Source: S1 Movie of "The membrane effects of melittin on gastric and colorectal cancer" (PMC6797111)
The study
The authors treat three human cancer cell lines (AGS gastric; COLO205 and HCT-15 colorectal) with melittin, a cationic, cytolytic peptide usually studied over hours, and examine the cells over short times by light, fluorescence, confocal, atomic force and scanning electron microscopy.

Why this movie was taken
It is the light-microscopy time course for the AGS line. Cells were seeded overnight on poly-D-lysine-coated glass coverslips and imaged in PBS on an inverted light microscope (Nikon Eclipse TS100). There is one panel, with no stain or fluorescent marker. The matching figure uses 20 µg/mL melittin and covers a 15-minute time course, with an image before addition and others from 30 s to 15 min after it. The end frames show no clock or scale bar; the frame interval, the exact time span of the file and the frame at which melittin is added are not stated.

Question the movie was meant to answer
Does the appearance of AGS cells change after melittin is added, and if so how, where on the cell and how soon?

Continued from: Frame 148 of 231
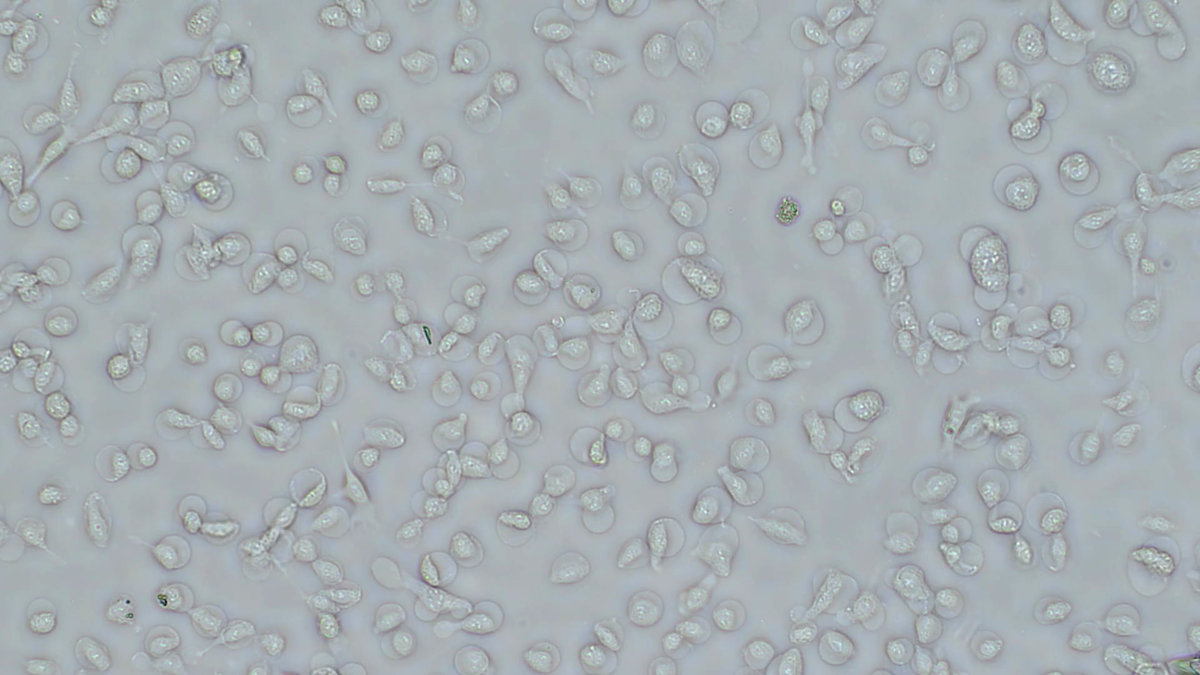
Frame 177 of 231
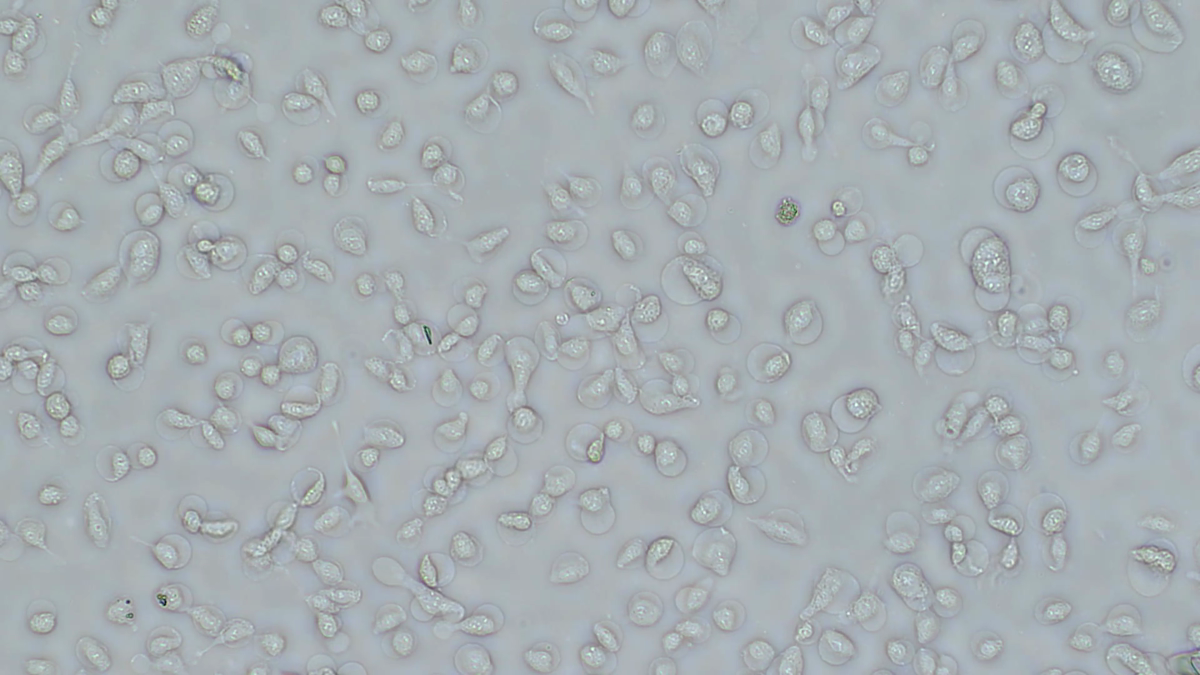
The AGS cells are now folding their last anchored processes into the envelopes around them, and those envelopes begin to fade. Left of the U-shaped chain, a domed cell keeps a short process anchored for most of the interval. The process then swings free and folds against the wall, leaving a compact body and a bright rod inside a nearly circular envelope. A tailed cell below the crowded centre bends more gradually into its own round dome. A tense membrane closing toward a sphere would fold in any part that loses its grip, without destroying it. A pointed cell below the upper branched cluster ends as small dense clumps inside a rounded envelope.

The folded bodies are probably elastic. In the arched cluster, the squeezed crown cell springs back to a round shape in a single step early on, weakening any idea that it had ruptured, and the clump on the branched cluster opens into a longer shape.

Swelling has not fully stopped, since a cell at the base of the chain enlarges a dome, and another slender spindle cell rounds up and blebs for the first time. Yet dome rims lose about a quarter of their contrast while a loose cell beside them stays sharp, perhaps as cytosolic protein leaks out.

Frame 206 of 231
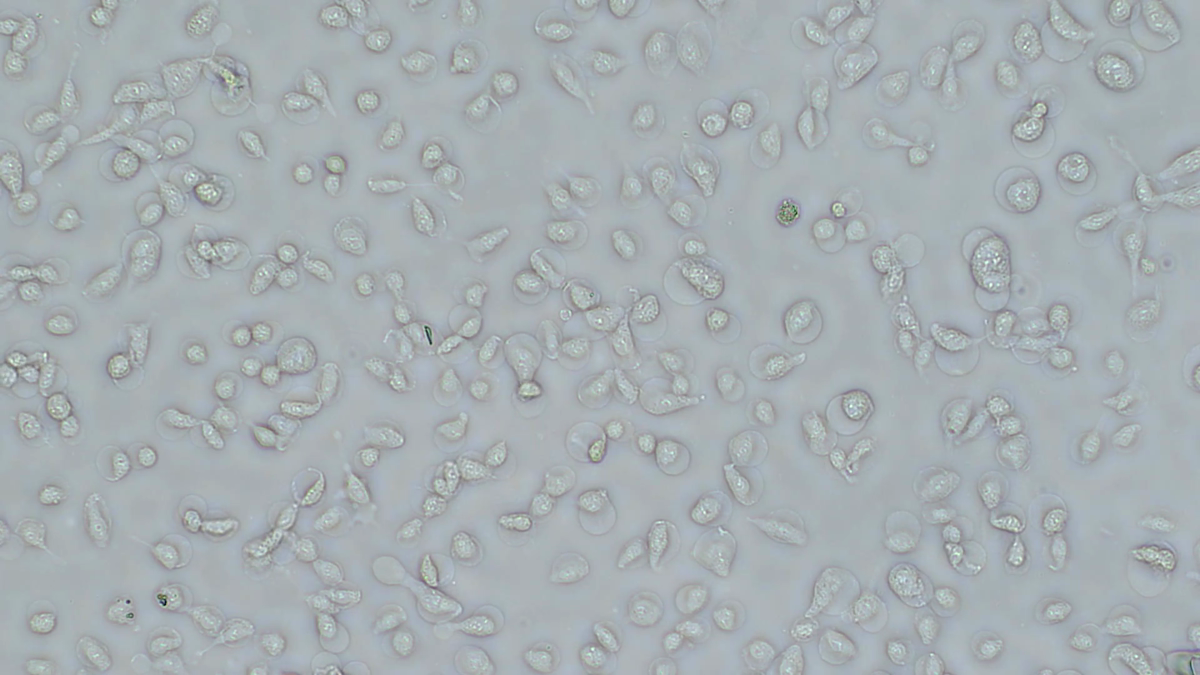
Folded granular bodies now spring back to longer shapes as the envelopes holding them slacken. Below the crowded centre, the tailed cell that had bent into its dome straightens in a single step early in the interval. Its dome does not vanish: it becomes smaller and fainter, and stays beside the body. Soon after, the domed cell left of the U-shaped chain pushes its folded process out again over a few frames, while its large envelope merely lengthens. Both stay extended. Loss of tension, through partial leakage in the first cell and perhaps in the second, would let an elastic core unfold. A pore-former in other cells can likewise make such swollen envelopes lose volume and reseal at a smaller radius (PMC5082891). So these bodies had not simply lost their cytoskeleton; some retain a stiff, shape-holding core.

Late in the interval, a long funnel-shaped cell suddenly shortens and its round partner is pulled up against it. A spindle cell left of centre, smooth and unblebbed until now, turns granular; its long process thins to a faint thread and leaves a bulb at the old tip. It is a very late responder.

The clump on the upper branched cluster gains a broad dome, so new envelopes still form. Other domes mostly keep their size while their rims fade.

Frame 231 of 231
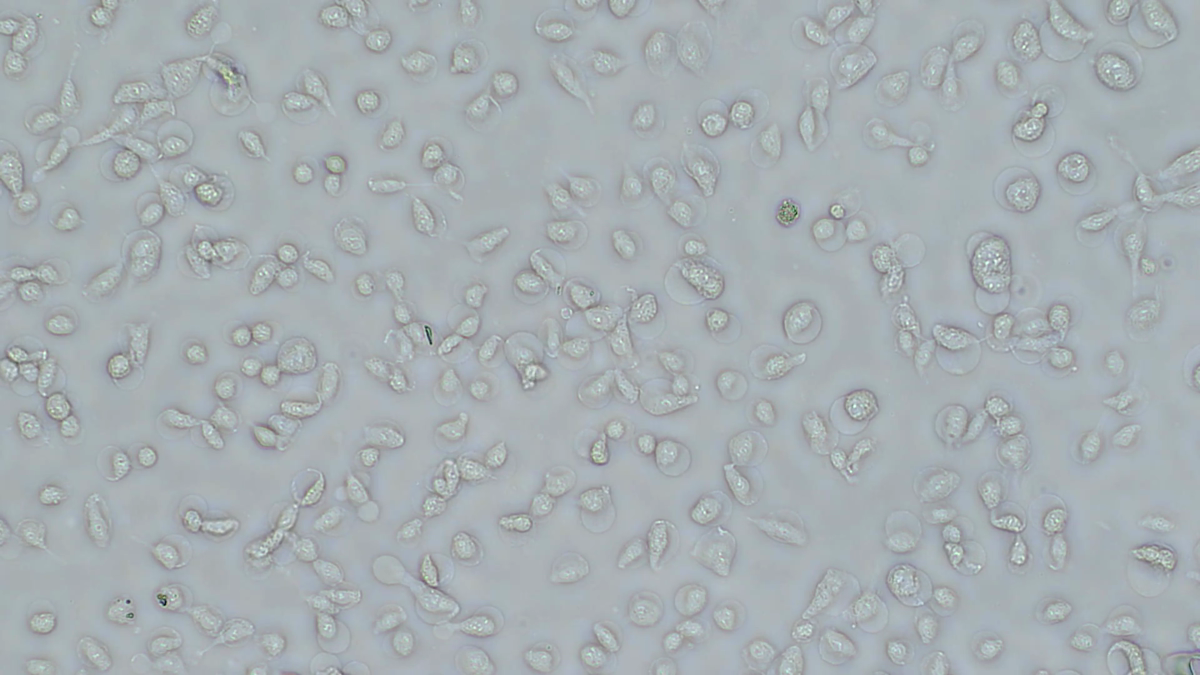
The AGS cells are winding down, and one more envelope fails in a way the frames can follow. Below the crowded centre, a dense granular crescent is held against a round, clear envelope. Early in the interval the envelope shrinks over several frames while still rounded, then fades to a faint remnant, and the body becomes a slightly longer, upright form. Shrinkage before fading fits leakage through a lasting or resealing hole better than instant bursting, and again the released body keeps its shape. An arched body at the lower-right edge of the field bends further while its domes remain.

The funnel-shaped cell compacts further, drawing its partner into a small clump at its domed base, while the partner's clear dome fades away. The late-responding spindle cell grows broad blebs. Most other domes keep their outline, but about a third of those measurable at frame 148 have lost over half their rim contrast. Rounded shape therefore does not show that protein is retained; in red cells, melittin lets haemoglobin out at constant shape (PMC5571175).

Across the movie, change begins soon after the fluid disturbance: granularity and blebs, then large domes and, later, loss of anchors, folding and local envelope failure. That fits melittin permeabilising the membrane, but without a control or death marker, cause and viability remain inferred.

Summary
AGS cells keep their spread shape through adhesion, cytoskeletal tension and a sealed plasma membrane. No clock or frame interval is given, so times are frame numbers. Shapes were stable at frames 1–7, with a fluid disturbance, probably melittin addition, at frame 5. By frame 12 many bodies were granular and knobbly, with the first blebs beyond a few already beaded cells; by frame 25 most cells blebbed. Melittin pores admitting ions and water would probably explain this. By frames 48–72 blebs had become fewer, larger domes that excluded granules, as membrane left the cortex over wider areas. From frames 48–72 onward processes shortened and anchors failed, and bodies compacted or folded inside clear envelopes through frames 121–177. Single resistant cells went on responding for the first time until about frame 198. From about frame 180 some folded bodies sprang straight as their envelopes slackened or shrank. Between frames 148 and 231 dome rims lost about 40% of their contrast, although most outlines remained and a loose cell nearby stayed sharp. Loss of protein from the domes is the likeliest reason, with local drainage in a few.

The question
The movie answers partly. The change in appearance is clear: smooth, spread cells (frame 1) become granular and knobbly with first blebs (frame 12), bleb almost everywhere (frame 25), and carry large domes while losing processes (frames 72 and 148). It begins at cell bodies and a few tapered ends, then reaches the tips of many processes; granules stay in the body. General onset falls between frames 7 and 12, soon after the fluid disturbance, but cannot be converted to seconds because the interval and addition frame are unstated. The paper's COLO205 movie shows a similar disturbance at its frame 5, followed by swelling and loss of dark rims, which strengthens the link to addition. Without a PBS-only control the movie cannot prove cause, and without dyes it cannot show pores or death.

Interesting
1. Folded bodies spring straight while their envelopes are still visible (frames 180–190), and another lengthens slightly as its dome shrinks (frames 211–217). Taut membrane may bend an elastic, perhaps keratin- or nucleus-based core, and partial leakage would release it. The straightening is clear in a few cells; the mechanism is a guess. Test: image labelled keratin, actin and membrane, and puncture domes with a laser.

2. Some cells respond very late: a refractile round cell at frames 74–80, and smooth spindle cells near frames 130, 160–177 and 198. Once begun, the round cell turned granular and blebbed within a few frames, so delay may lie in reaching a damage threshold. Weaker peptide binding, cell-cycle stage or membrane composition could cause it; the delay is well supported, the reason unknown. COLO205 cells also respond one by one. Test: fluorescent melittin with calcium and cell-cycle reporters, then tracking of each cell's onset.

3. Domes enlarge smoothly, exclude granules, and later fade, mostly without shrinking. They may first retain proteins, then lose them through larger lesions. Melittin lets haemoglobin leave red cells at constant shape (PMC5571175), and another pore-former makes swollen cell membranes leak and reseal (PMC5082891). Confidence is moderate for the sequence and low for the cause. Test: cytosolic GFP, dextrans of graded size outside, propidium iodide, and osmotic protection with large sugars or PEG.

